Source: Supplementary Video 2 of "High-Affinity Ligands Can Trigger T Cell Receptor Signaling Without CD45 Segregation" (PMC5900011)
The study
The authors place Jurkat T cells on glass-supported lipid bilayers carrying anti-CD3 antibody fragments (scFv) of high or low affinity, on a short or a long tether, and examine how the phosphatase CD45 is distributed relative to engaged TCRs.

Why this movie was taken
It shows one representative live Jurkat cell contacting a bilayer with OKT3-CD43, the high-affinity scFv on the long tether (CD43 ectodomain). Imaging is by TIRF, which shows only the cell surface close to the glass. Green is CD3 (CD3ζ-GFP); red is CD45 (Fab-DyLight650). Top left: green; top right: red; bottom left: merge; bottom right: clock in minutes:seconds, from 00:00 to 08:47 over 30 frames (about 18 s apart on average). Scale bar 4 µm. The first frame is black.

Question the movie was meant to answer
How are CD3 and CD45 arranged relative to each other at the contact surface, and does this change with time?

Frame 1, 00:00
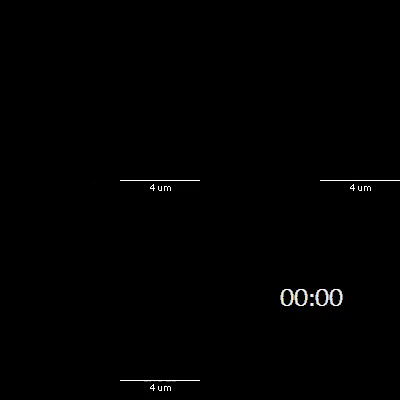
The system is a Jurkat T cell about to meet an artificial antigen-presenting surface: a fluid lipid bilayer whose mobile OKT3 fragments bind CD3 with high affinity. In T cells generally, the kinase Lck phosphorylates CD3 tails, including those of the ζ chain tagged here, and ZAP-70 docks on them. CD45, an abundant phosphatase with a large, rigid ectodomain, strips those phosphates, though it also keeps Lck active by removing its inhibitory phosphate. In the kinetic-segregation model, a short receptor–ligand bond pulls the two membranes to about 15 nm apart, which squeezes CD45 out and lets phosphorylation win. Here the CD43 ectodomain lifts the scFv off the bilayer, so bound membranes should sit farther apart and leave CD45 more room. The experiment asks whether CD45 still separates from strongly bound CD3 under those conditions, and whether the arrangement changes as the contact matures.

At 00:00 neither CD3ζ-GFP nor CD45 is detectable. Because TIRF reaches only roughly 100–200 nm above the glass, the cell has probably not yet landed, but a fully black frame could also be a blank exposure, so it gives no information on how the two proteins are arranged before contact.

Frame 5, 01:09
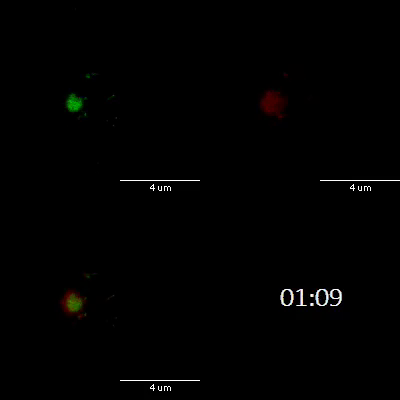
The Jurkat cell has landed and is building its first bound contact, recruiting CD3 faster than the contact itself spreads. By 00:17 the membrane shows a CD45 patch roughly 0.9 µm wide with only a small, dim CD3ζ-GFP spot inside. By 01:09 CD3 has brightened steadily and fills about 0.85 µm, while CD45 has widened only to about 1.3 µm. Receptors are probably diffusing in and being trapped by mobile, high-affinity OKT3, which also zippers more membrane onto the bilayer.

CD45 surrounds the CD3 patch but still overlaps it, with no clear hole at the centre. There is thus no strong exclusion yet, as the long tether might allow. The CD45-rich rim could be displaced phosphatase, or simply close membrane where CD3 is not yet bound.

Small CD3 spots and short streaks, a few with CD45, appear beyond the main patch and are probably microvilli or membrane folds touching down separately.

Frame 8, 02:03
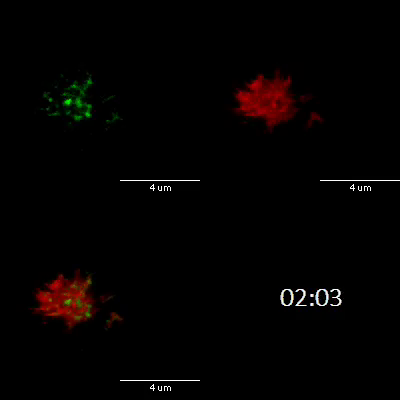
The Jurkat cell has switched from building one small contact to active spreading, and its bound receptors are reorganising into microclusters. CD45 marks a footprint that widens from about 1.3 to 3 µm within 54 s. Its spiky edge suggests actin-driven protrusions, probably triggered by TCR signalling, although neither actin nor signalling is imaged.

The central CD3 patch becomes uneven by 01:27, condenses into a bright bar with fragments by 01:44, and is a scatter of submicron clusters by 02:03. Receptors probably coalesce where OKT3 holds them while spreading membrane pulls the patch apart and captures new receptors farther out.

CD45 also brightens throughout, probably as membrane settles closer to the bilayer. It lags beneath CD3: its signal under the central bar at 01:44 is about a fifth lower than around it, and under individual clusters at 02:03 up to a third lower. This is early local segregation despite the long tether, but it is only relative, because CD45 under CD3 still rises by almost half from 01:09 to 02:03. The surrounding membrane simply gains more. CD45 reaching across the whole footprint favours the earlier rim being newly apposed membrane rather than mainly displaced phosphatase.

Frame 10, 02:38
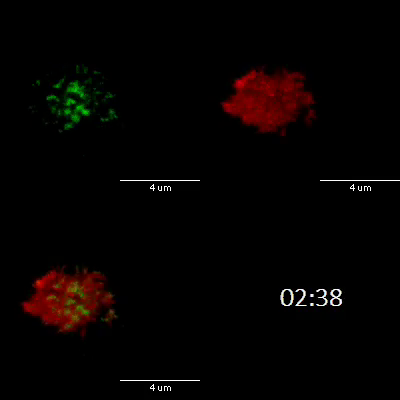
The Jurkat cell keeps spreading and fills the gaps between its protrusions, turning a spiky contact into a more continuous sheet. The CD45 footprint widens from about 3 to 4.2 µm by 02:20, then more slowly to about 4.7 µm at 02:38. It absorbs one outlying touchdown and reaches the other, which supports these being early contacts of the same cell. The smoother edge suggests branched, lamellipodium-like actin growth, although actin is not imaged.

CD3 forms more numerous, broader clusters concentrated in the older, central membrane, with small specks near the advancing edge. Receptors probably start binding OKT3 wherever new membrane lands, then accumulate as clusters grow or merge; individual clusters cannot be followed well enough to show inward transport.

CD45 remains nearly continuous through the CD3-rich region and is brightest in edge lobes with little CD3. The dips beneath CD3 become shallower rather than opening into holes: by 02:38 CD45 under most clusters is within about 10% of that around them. The early segregation was therefore transient, and strong binding has clustered CD3 without lasting, resolvable CD45 exclusion so far, though nanoscale separation could be hidden.

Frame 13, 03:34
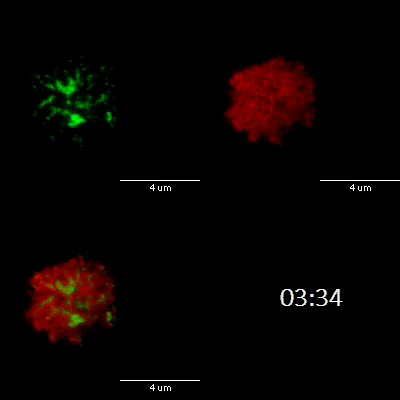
The Jurkat cell is rounding out its contact while gathering bound receptors into fewer, larger assemblies. The CD45 footprint stays about 4.6 µm along its long axis but grows from about 3.4 to 4.4 µm across, with the largest step between 02:58 and 03:16. Spreading has therefore moved to the sides that lagged behind, probably as actin-driven protrusion continues there.

CD3 passes from scattered clusters through a looser, partly joined chain at 02:58 to two dominant clusters by 03:16, each just under 1 µm wide, and these persist at 03:34. Elongated CD3 clusters now point roughly inward. In other Jurkat cells, microclusters move mostly toward the centre (PMC12936205), and similar flow could align and merge these, although cluster fusion by diffusion is also possible. Over the whole contact CD3 still spreads outward slightly with the footprint, so no net centralisation shows yet.

CD45 still spans the CD3-rich region. Its brightest edge lobes have faded, though one flank stays brighter. Beneath the two dominant clusters it is only about 10–15% lower than around them. A smaller, dimmer CD3 streak near the centre lies in a clearer dip, about a quarter lower at 03:34, so local depletion does not simply follow the amount of CD3.

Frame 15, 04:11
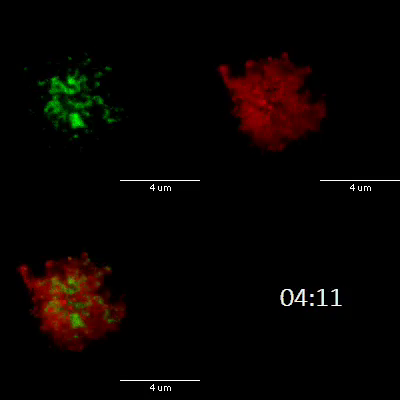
The Jurkat cell reaches its widest spread while remodelling its edge locally, advancing in most sectors and withdrawing in a few. The footprint grows from about 14 to 16 µm². At 03:52 CD45-bearing membrane extends beyond the outlying CD3 cluster; by 04:11 it joins the main contact more broadly. A roughly 1 µm finger with a CD45-bright tip and little CD3 also appears, while neighbouring edge recedes slightly. Actin-driven probing probably produces this, although changes in membrane–bilayer spacing could contribute.

Bound receptors remain mobile as assemblies. Their inward-pointing streaks persist at 03:52, but by 04:11 the upper dominant cluster has opened into a curved, branching chain and a side streak has become a broader patch. The lower large cluster stays compact and nearly stationary. This rearrangement argues against steady inward transport.

CD45 becomes patchier near the centre, with small bright spots and dips among CD3 clusters. The most consistent dip follows the short central CD3 streak, where CD45 is about a third lower than around it by 04:11. CD45 still overlaps the compact cluster, at only about 15% below its surroundings, so local sorting has appeared without extensive exclusion.

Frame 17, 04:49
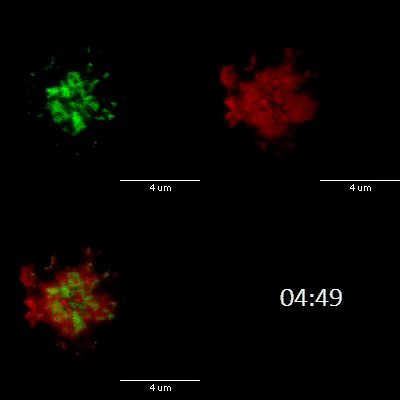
The Jurkat cell is now withdrawing much of its contact edge while its bound receptors consolidate in the middle. The footprint loses about a fifth of its area, shrinking from about 4.7 to 4 µm across. The CD45-tipped finger swells into a rounded lobe by 04:30 and hangs on a thin, dim neck by 04:49, when small spots, some containing CD3, remain beyond the receding edges. The links have probably lifted toward the limit of TIRF range while OKT3-bound or otherwise adherent points hold on. Withdrawal is not uniform: CD45-bright, CD3-poor lobes push out beside the finger, so local protrusion continues, probably with actin contracting or disassembling elsewhere.

CD3 brightens and its clusters broaden into a nearly joined group about 3 µm across. The upper chain closes into a small loop around a CD45-containing gap, and the lower compact cluster lengthens. Total CD3 rises by about a fifth while CD45 per area does not, which favours receptor capture over closer membrane apposition alone.

CD45-rich edge lobes contrast with the CD3-rich centre, but this is coarse zoning, and CD45 under the large clusters nearly matches that around them. The short central CD3 streak is the exception: CD45 there falls to little over half of its surroundings by 04:49.

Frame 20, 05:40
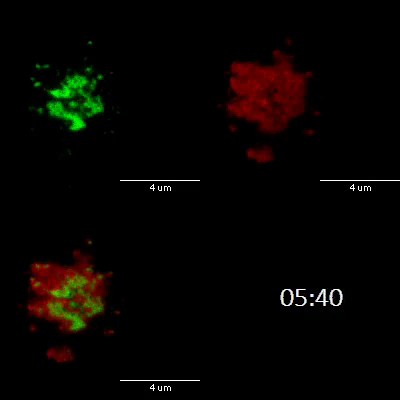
The Jurkat cell is relocating its contact: it fills in one flank while pulling back the opposite one. Beside the earlier lobe, CD45-bearing membrane encloses an uncovered pocket at 05:06, extends as two CD3-tipped fingers by 05:22, and closes most of the gap between them by 05:40. Actin-driven protrusion probably advances the fingers, with OKT3 holding their tips. The opposite edge retreats about 0.6 µm, leaving small spots behind. An isolated CD45-rich, CD3-poor patch grows to about 1.4 µm, showing that membrane can come close without much CD3 accumulating.

Bound receptors join into larger bands. By 05:22 the two lower clusters are firmly linked, and those on the retreating side form one broad patch, probably as the edge sweeps captured receptors inward. The bands now partly encircle a CD45-containing middle instead of forming one central cluster.

The central CD3 streak, now a compact spot, remains in its CD45 dip, with about half the surrounding CD45 at 05:40; this is the most persistent local segregation so far. The larger bands begin to join it: CD45 beneath them is close to its surroundings at 05:06 but about a fifth lower by 05:40. CD45 is still clearly present there, so exclusion remains partial.

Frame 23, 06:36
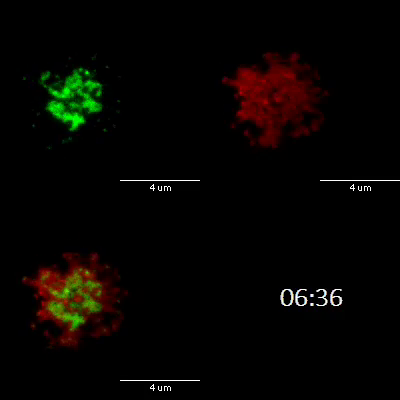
The Jurkat cell reverses the shift of its contact, spreading again on the flank that had retreated while its bound receptors largely hold position. CD45-bearing touchdowns line that flank at 05:58, an arc encloses uncovered gaps by 06:16, and the edge ends up roughly 0.8 µm farther out by 06:36. Actin-driven protrusions probably land first and the membrane between them follows. The isolated CD45-rich patch moves inward, then joins the main contact through a neck, supporting its origin in the same cell. Meanwhile, the lower finger on the opposite flank withdraws.

New peripheral membrane carries only specks of CD3. Receptors may need longer to accumulate there, or too few may remain unbound. The older CD3 clusters now form a fairly stable, branching network.

From 05:58 onward, a small CD45-rich island persists in a CD3-poor gap near the centre, beside CD3 with reduced CD45. This strengthens the evidence for submicron sorting, but CD45 still overlaps most CD3, so exclusion remains partial.

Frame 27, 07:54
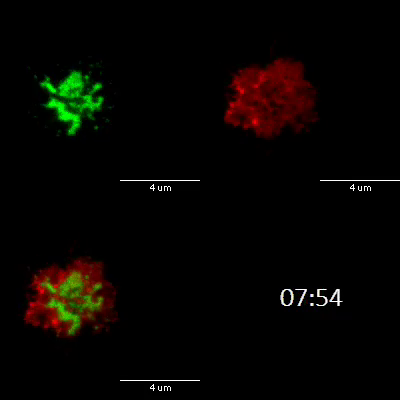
The Jurkat cell is consolidating its contact, trimming protruding lobes while filling the gaps between them. The CD45 footprint shortens from about 4.7 to 4 µm along one axis. On one flank, a detached CD45-rich touchdown brightens by 07:14, gains bridges by 07:33 and merges into a continuous lobe by 07:54. Actin-driven protrusion probably closes this gap while other edges retract.

Bound receptors reorganise within their network. The lower CD3 band narrows into a bent ribbon that reaches toward the receding edge, the upper clusters merge into a broader patch, and short side arms point roughly inward. Actin flow may align them, but the ribbon's outward extension argues against uniform inward transport.

CD45 now concentrates in bright spots and strips beside the CD3 ribbon and streaks, giving the clearest side-by-side sorting so far. Much of this contrast comes from CD45 enrichment in CD3-poor membrane; CD45 remains detectable beneath CD3. The central CD45 island persists to 07:33 but is indistinct by 07:54, so individual zones remain dynamic and exclusion partial.

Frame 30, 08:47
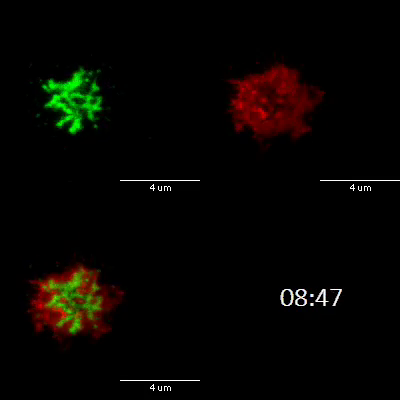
The Jurkat cell keeps its contact area nearly constant while drawing its compact receptor assemblies out into a more branched, still connected network. The lower CD3 ribbon persists at 08:13, splits into a wedge and a curved tail by 08:30, and becomes several outward-radiating arms by 08:47, as the upper patch narrows. Actin forces may pull bound receptors into these strands, though cluster fission and re-fusion could also contribute. CD3 keeps rising, but only slowly, so rearrangement now outweighs recruitment. Meanwhile one flank recedes slightly and the opposite flank extends a CD45-bearing, CD3-poor point.

CD45 now brightens in the notch opened by the splitting ribbon and within small gaps of the CD3 mesh, including a central island that is distinct again by 08:30, while several central dips lie along CD3 strands. CD45 probably moves into membrane as bound receptors leave it, so the two proteins interdigitate at submicron scale.

Over the whole contact, this cell thus goes from near-complete overlap, through brief early dips that faded, to weak but widespread sorting, with CD45 under CD3 still at about 85% of its surroundings. No single central CD3 cluster or wholesale CD45 exclusion forms. The long tether may explain that tolerance, but finer segregation could be unresolved, and signalling is not measured.

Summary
A T cell reads this bilayer through CD3, which mobile, high-affinity OKT3 captures, while CD45 can strip phosphates from CD3 wherever the two mix. The long tether should leave CD45 room to stay. The Jurkat cell first formed a CD3 patch under 1 µm wide within a slightly larger CD45 area (00:17–01:09). It then spread quickly, probably by actin protrusion, to about 4.7 µm by 02:38, as CD3 broke into submicron clusters and CD45 covered nearly the whole contact. The footprint peaked at about 16 µm² at 04:11, lost about a fifth by 04:49, then mostly shifted by local advance and withdrawal. From 03:16 to 06:36 receptors gathered into larger clusters, then bands and a branching network about 3 µm across. CD3 accumulated steadily until about 06:55, then slowed severalfold. By 08:47 it formed outward-radiating strands interleaved with CD45, without a single central cluster.

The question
CD3 and CD45 share most of the contact, but their arrangement changes, and not in one smooth trend. They overlap at first; CD45 then lags by about a fifth under the central CD3 bar at 01:44, and by up to a third under clusters at 02:03. These dips fade by 02:38. From 03:34 a short central CD3 streak sits in a CD45 dip that deepens to about half of its surroundings by 05:40. Only from about 05:22–05:40 does weak sorting spread to the large CD3 bands, where CD45 is typically 10–25% lower to the end, with CD45-rich islands and notches in CD3 gaps. In the paper's short-tether movie (OKT3-1), CD45 under most CD3 clusters is only about 15–50% of its surroundings from about two minutes on, leaving clear holes, and CD3 gathers into a ring around a central CD45 island. Exclusion is thus much weaker here. The pair fits an effect of tether length, but it is one cell each, display scaling is unknown, nanoscale segregation could be hidden and signalling is not imaged. In earlier work OKT3 on long tethers still activated Jurkat cells (PMC5502409), so weak exclusion need not mean weak triggering.

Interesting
1. Bound CD3 ends as a radiating, connected mesh rather than one central cluster (07:54–08:47). Actin cables or membrane folds might shape it; the pattern is clear, the cause a guess. Elsewhere Jurkat microclusters move mostly inward, whereas primary T cells also carry many outward (PMC12936205). Imaging F-actin alongside CD3, then adding latrunculin or a myosin inhibitor, would test this.

2. CD45 becomes locally brighter in CD3 gaps, not merely dimmer under CD3 (06:36, 08:47), and its deepest dip lies under a modest central CD3 streak rather than the brightest clusters. CD3-dense strands could corral it, or membrane height and folding could vary. I am fairly sure of the pattern, unsure of the reason. A neutral membrane dye, height-sensitive imaging and single-molecule tracking of CD45 would separate these.

3. Late peripheral membrane carries little CD3, although earlier advancing edges carried specks and clusters (02:38 versus 06:36), and total CD3 gain slows soon after. Free receptor or local OKT3 may be depleted, the new membrane may sit too high to bind, or bleaching may offset arrival. The difference is moderately certain. Labelled OKT3, CD3 photobleaching recovery and varied ligand density would help.

